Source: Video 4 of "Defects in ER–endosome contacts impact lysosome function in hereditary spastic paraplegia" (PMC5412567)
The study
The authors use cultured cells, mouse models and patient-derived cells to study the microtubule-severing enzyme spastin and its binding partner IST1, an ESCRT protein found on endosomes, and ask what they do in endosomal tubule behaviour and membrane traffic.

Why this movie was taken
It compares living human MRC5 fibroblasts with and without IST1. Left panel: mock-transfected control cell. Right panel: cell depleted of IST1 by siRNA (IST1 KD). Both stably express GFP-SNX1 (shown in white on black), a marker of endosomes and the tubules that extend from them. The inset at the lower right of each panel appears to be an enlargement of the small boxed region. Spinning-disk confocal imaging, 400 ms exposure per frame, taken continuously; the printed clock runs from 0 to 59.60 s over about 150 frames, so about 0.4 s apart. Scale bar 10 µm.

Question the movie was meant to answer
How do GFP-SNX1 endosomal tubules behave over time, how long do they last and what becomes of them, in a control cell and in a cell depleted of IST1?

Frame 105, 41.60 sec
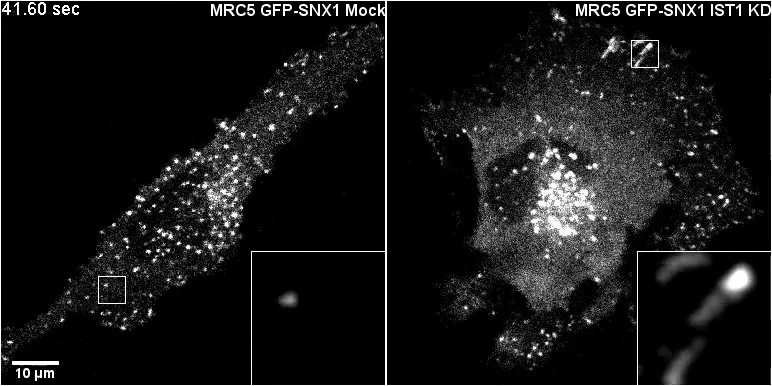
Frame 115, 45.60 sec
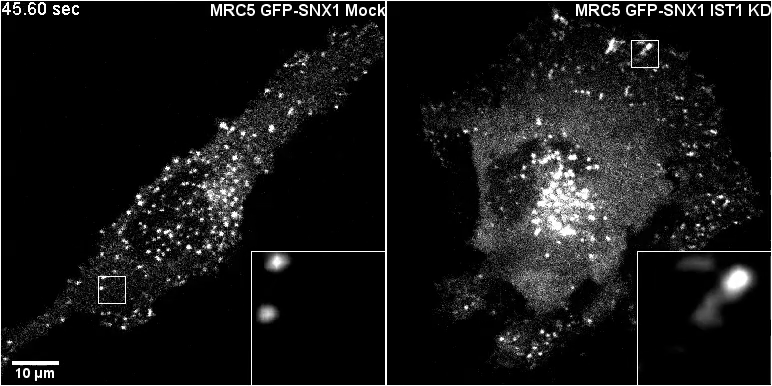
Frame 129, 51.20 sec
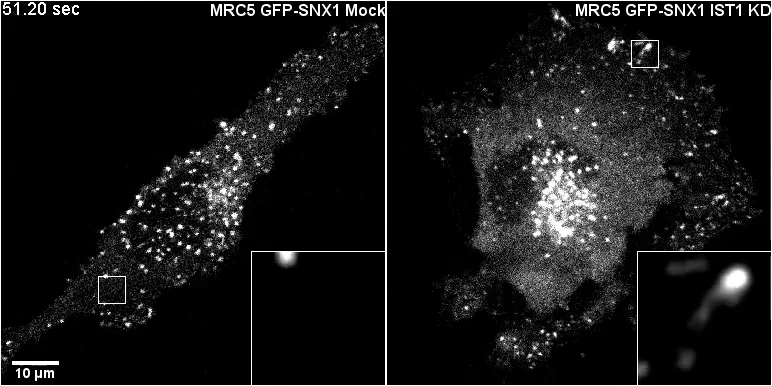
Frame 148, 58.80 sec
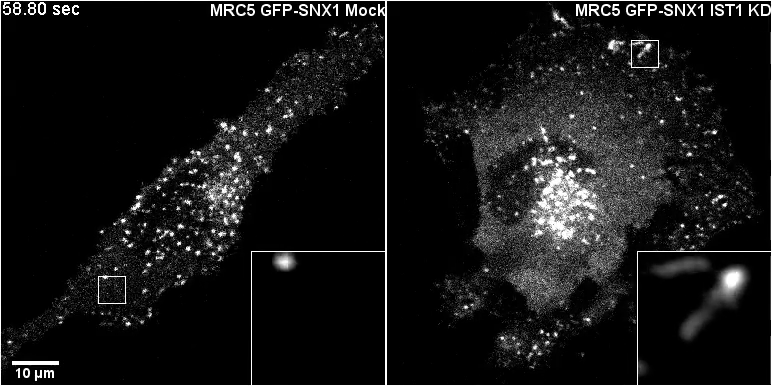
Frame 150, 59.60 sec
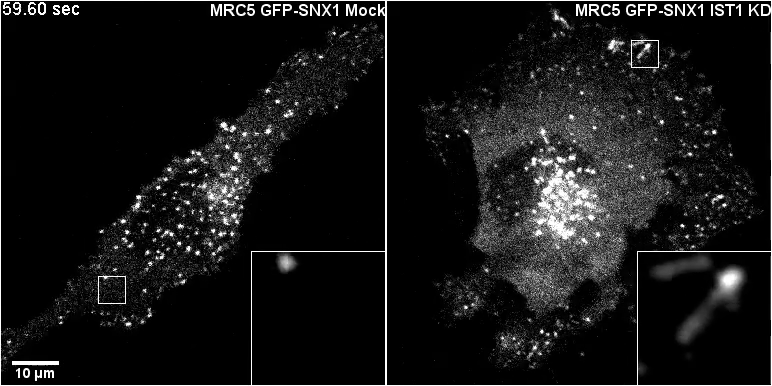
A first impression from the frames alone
Depleted tubule parts midway, keeps a stub at its base and regrows from it. Seen: the tubule bulges in its middle (about 38-39 s), thins to a bridge (40.8 s) and parts by 41.6 s. The distal piece then leaves. A stub stays broadly joined to the vacuole, regrows to about 3 µm and is still attached at the end. The two clearest control cuts (22.0 s and 35.6-36.0 s) are near the base and leave a compact body. Inference: IST1 may help place the cut at the neck as well as time it. Without it, tubules might break only at mechanically weak points, so the endosome sheds tips and never resets. This rests on one clear depleted event.

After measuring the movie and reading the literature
Endosome tubule snaps midway; its stub regrows
In one cell lacking the protein IST1, a single endosome's tubule broke about 2 micrometres out and the stub left behind regrew, a kind of break the paper already counts as more common without IST1, although the same endosome had earlier cut a tubule right at its base.

The proposed rule, that without IST1 tubules break only at weak points and the endosome never resets, is contradicted by the movie itself. Of three cuts made by the one depleted endosome followed, one was basal, one clearly midway, and one a probable small tip loss. Tests that could show IST1 sets cut position (many tubules corrected for length, rescue, a membrane or ER marker) cannot be run here.

The reported event is real. A tubule of at least 4.5 µm thins to a bridge and parts at frames 103-106, about 2.1 µm from the endosome; other thresholds give about 1.7-2.2 µm. In the unenhanced panel the gap falls from 101 to 23-31, within the no-tubule range though mostly slightly above its mean of 20. The outer piece leaves on its own, so a hidden thread or focus change is unlikely. The stub remains and is 3.0 µm long at the last frame, partly because the body edge drew in. Growth was uneven: the stub lengthened at frames 121-127, and a faint limb then separated, probably a second tip, although a faint spot was already near there.

The first reader did not count the earlier basal cut. At frames 12-14 the same endosome sheds a tubule of about 2.0-2.3 µm at its neck and keeps only a short shoulder. On the control side, only the cut at frames 55-57 is securely basal; the parent of the second is uncertain.

The paper has already measured this. It separates fission within 1.5 µm of the body, fission elsewhere and collapse, and reports less basal breakage without IST1. In Fig. S2B, breaks away from the base rise from about 3% to about 12%, while basal breaks fall from about 62% to about 54%. The event is an example of that minority class, and most depleted tubules that break still do so at the base.

The cause of this cut's position is untested. Longer tubules expose more length beyond a fixed limit; ER contact or a constriction along the tubule could place it, as spastin and IST1 lie at several constrictions in Fig. S2D; pulling is unmeasured, and bare tubes resisted it in vitro. Work on coronin shows that ER and actin at the bud neck set cut position.

What I did not find described in the passages and figures read is the stub's persistence and regrowth. That rests on one endosome in one cell, with no control midway cut for comparison. Videos 1-3 contain no IST1-depleted cells and show no second clear case (0 of 3). Scoring stub fate and fractional cut position in the authors' existing 900 tubules would settle it.

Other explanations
(1) Longer tubules expose more length beyond a fixed 1.5 µm limit, with no placement role for IST1. For: this endosome cut basally at about 2.3 µm length and midway at 4.5 µm or more; the paper bins by absolute distance. Against: the probable second tip loss came from a shorter tubule, which length alone does not predict; no length-corrected data. About 45%. (2) Cut set by an ER contact or constriction part-way along. For: fission at ER is about as frequent with or without spastin (Fig. 1C); spastin or IST1 lies at several constrictions along a tubule (Fig. S2D). Against: no ER channel here, and IST1 is depleted. About 40%. (3) Pulling snaps a thin point. For: the tip advances while the bridge thins, frames 98-104. Against: force unmeasured; bare tubes did not break on axial pulling in vitro, coated ones did. About 30%. (4) Continuous SNX1-poor membrane or focus change. For: one marker, one plane; gap slightly above the no-tubule mean. Against: the distal piece moves off by itself and the stub stays in focus. Under 5%. Rivals 1-3 can act together and do not sum to 100%.

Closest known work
PMC5412567 (source, opened) is the nearest: same cells, same knockdown, cut position in three classes. Left as new: only the fate of the stub after a midway cut, and length-corrected cut position. PMC9274145 (passages opened): ER contacts and confined actin at the bud neck set where endosome buds cut; losing type I coronins stalls fission. Different proteins; the passages read do not report midway cuts with regrowth. PMC9303997 (passages opened): CHMP1B-IST1 coats sever pulled tubes in vitro; no endosome cut position. PMC5179261 (abstract opening only, not opened): automated tubule counting after spastin loss.

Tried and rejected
Focus loss, bleaching (cell mean 64.9 to 62.3), repeated frames and inset contrast as causes of the gap: rejected. Cut distance as a product of one threshold: rejected for frames 104-106. Another tubule in the depleted cell separates from a bright bead at frames 82-92 but seems rejoined or overlapping by frame 98; not counted. Video 1 spastin-depleted: abrupt shortening at frames 92-95, retraction and cut not separable; not counted. Video 1 mock: basal. Video 2 mutant: shortens at frames 124-129 with no departing piece, so collapse. Video 3 mock and spastin-depleted: cuts near the body, no stub. Video 5 is a fixed-cell reconstruction; not opened.

